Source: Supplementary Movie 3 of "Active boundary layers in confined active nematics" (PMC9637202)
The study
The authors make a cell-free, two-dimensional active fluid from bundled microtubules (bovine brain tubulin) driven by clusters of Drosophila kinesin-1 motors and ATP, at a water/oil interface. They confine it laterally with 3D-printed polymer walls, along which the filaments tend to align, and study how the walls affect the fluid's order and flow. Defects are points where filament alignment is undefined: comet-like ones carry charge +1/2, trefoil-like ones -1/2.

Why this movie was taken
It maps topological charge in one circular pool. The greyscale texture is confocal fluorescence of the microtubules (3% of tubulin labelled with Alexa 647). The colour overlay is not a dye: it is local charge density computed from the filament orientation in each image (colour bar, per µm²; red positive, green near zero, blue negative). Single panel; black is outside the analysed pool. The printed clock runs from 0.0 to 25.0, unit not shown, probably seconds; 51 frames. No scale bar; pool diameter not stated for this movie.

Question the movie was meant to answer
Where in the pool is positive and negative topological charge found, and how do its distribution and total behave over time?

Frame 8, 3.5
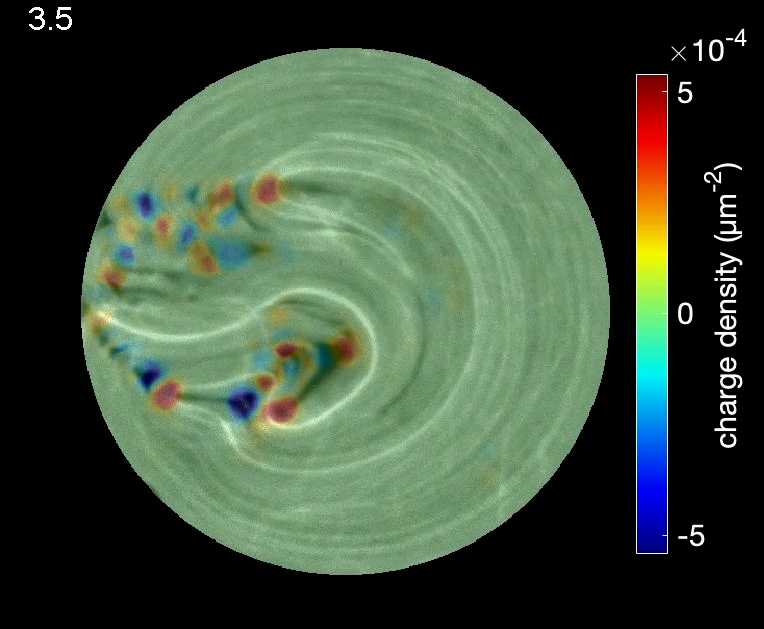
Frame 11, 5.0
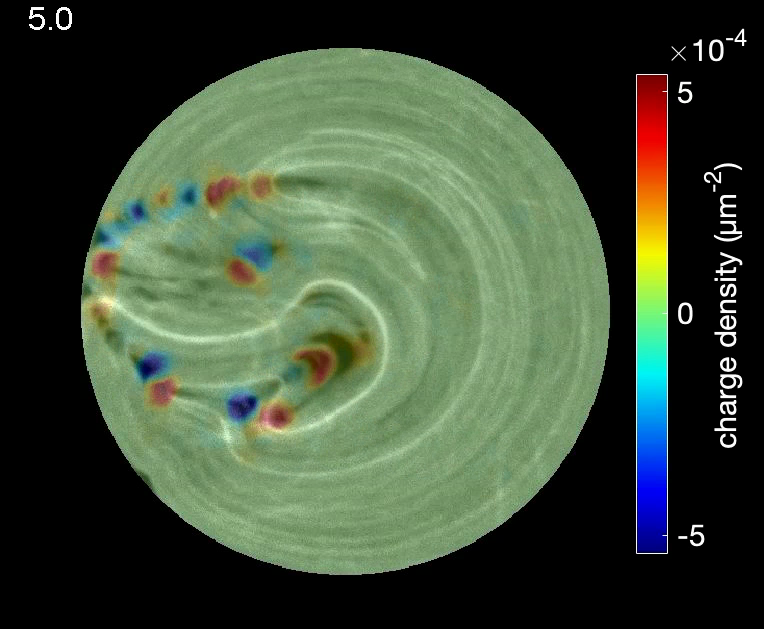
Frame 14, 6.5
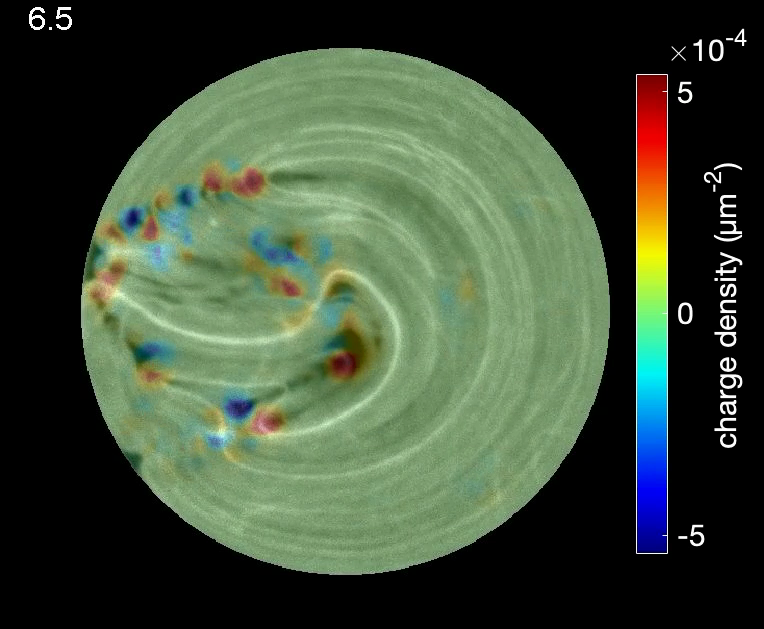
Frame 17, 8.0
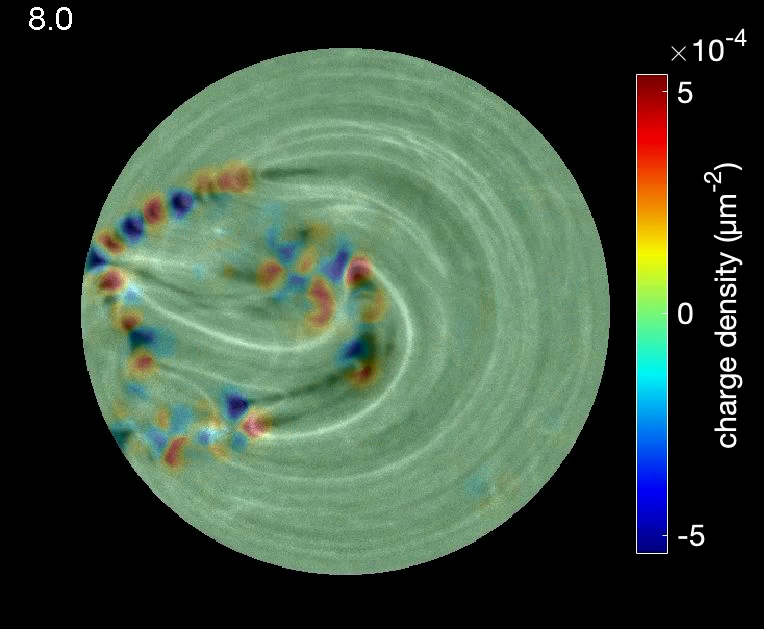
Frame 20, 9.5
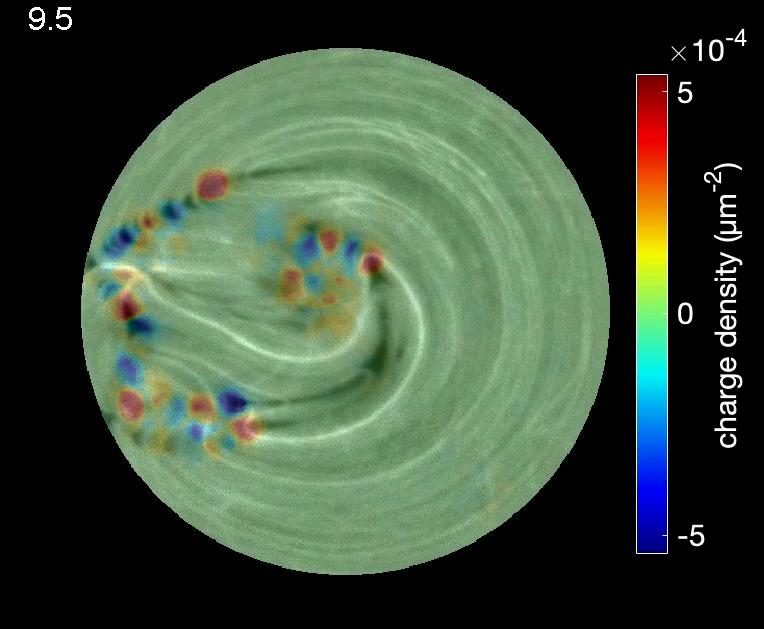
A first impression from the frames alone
Wall defects open on either side of one root, slide into it, and each merger consumes a positive. Seen: a far-flank notch opens at 2.0 and joins the root at about 7.0. A near-flank notch opens near 5.5, approaches from the other side, grows its own bundle root, and joins by about 15.5-16.0. In both cases a positive lies between the two sites and is later lost. Inference: wall-parallel material converges on the root from both sides and leaves as an inward bundle, making the root an attractor for wall defects. In a full cycle, notch opening would supply a bulk +1/2 and a wall -1/2, and merger would take a +1/2 back. The wall would then be both source and sink with a recurring rhythm. Two events cannot establish that rhythm.

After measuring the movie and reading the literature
Wall defects born beside the root merge pairwise
In one round pool of motor-driven filaments, two new defects open at the wall on either side of the resident one and fuse with it in turn (2 of 2 in this movie), a nucleation-and-merging cycle that the source paper already describes, plots and draws.

What is not shown comes first. The reader's cycle needs each opening to emit a bulk +1/2 and each merger to take one back. Emission could not be shown: the overlay stays blank beside the second notch for its first 2.5 units or so. At merger one red blob fewer remains, 2 of 2 by eye, but blob identity is lost in smoothing and crimp chains. No forces were computed here.

What is seen. One bright bundle is rooted at the wall. A dark notch opens above it by clock 2.0 and fuses at 7.0-7.5. A second opens below it by 4.0-4.5 and fuses at 15.5-16.0. Both are strong in plain intensity, at roughly 10-28 noise SD for most of their course. The observation stands, 2 of 2, with two corrections: the second notch opens earlier, and the root is not a fixed target. It travels 14 degrees up and then 18 degrees down, meeting each newcomer within about 1.3 degrees of the midpoint.

Cause. Wall texture converges on the root from both sides, at up to 2-3 degrees per unit, so converging flow is measured. Against pure advection, the root moves too, and the second notch starts faster than the early texture measured there. Attraction plus flow fits better (inference) and agrees with the paper's force maps.

Longer record. Movie 2 includes this stretch, so it is the same pool. There 16 of 16 clear openings, 19 of 19 with doubtful ones, move to the current root and join it. Very short-lived notches would be missed, and one stationary track was excluded as a fixed stripe. Openings come in bursts, with none that merged between about 108 and 336, so a rhythm is not supported; the paper calls nucleation random. Elsewhere, a 200 um pool has merging branches at several roots and a 130 um pinned pool has none. The single-root claim is limited to this pool.

In print. The source paper reports birth with an ejected +1/2, merger of two -1/2 wall defects with an intercalated +1/2, converging flow, attraction, and a disk kymograph with a two-sided fork. Supplementary Fig. 3c shows two newborn defects merging pairwise until one remains. 'Wall as source and sink' restates this.

Leftover. Small bumps in the paper's total-charge trace near 7.5 and 16.5 s coincide with the two mergers, probably a transient of the calculation (inference). Low interest.

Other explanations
(1) Pure advection onto a passive root, the reader's inference: converging drift supports it. Against: the root moves 14-18 deg to the midpoint, and notch 2 starts at about 2.5 deg/unit where early texture at 220 deg gave only 0.5 (weak match, 0.34). Likely contributes; about 20% as the whole cause. The paper's force map gives net attraction (Fig. 4e-g).
(2) Notches heal or leave: 0 of 16 clear openings in Movie 2, but sampling was every 1.5 units, so notches living under about 3 units could be missed; the paper marks rare dead ends in the annulus (Fig. 1c). Under 5% for the two events here.
(3) Overlay artefact: crimps carry red-blue chains, so blob loss is uncertain (about 15% for that part), but the notches merge in intensity alone.
(4) Periodic source-sink cycle: under 5%.

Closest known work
PMC9637202 (opened; source paper): same pool, events and mechanism. Left as new: only the midpoint meeting angles (2 events) and the coincidence of the Fig. 2d bumps with the mergers. Its text cites Opathalage et al. (not opened) for periodic nucleation in circular cavities, with a central +1/2 annihilating the new negative defect; by its account that dynamics is different. PMC9929493 and PMC12136475 (search abstracts only, not opened): defect trapping at an activity jump, and crack closure in microtubule networks; neither abstract mentions like-sign wall-defect merging.

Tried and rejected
Fixed root as one-way attractor: rejected, both sites move. Regular rhythm: rejected on Movie 2 intervals. Following each positive through a merger: failed, blobs fuse and crimps add red-blue chains. +1/2 emission per opening: not shown, overlay blank at early notch 2; Movie 2 has no charge map. Automatic linking in Movie 2: short branches are 2-8 samples and identities swap at mergers, so the ends were read by eye from checks. One detected track (267-271.5, 186 deg, 7 SD) did not move to the root; it lies on a faint stationary stripe in the kymograph and was excluded. Movie 1 kymograph: badly centred, unused.

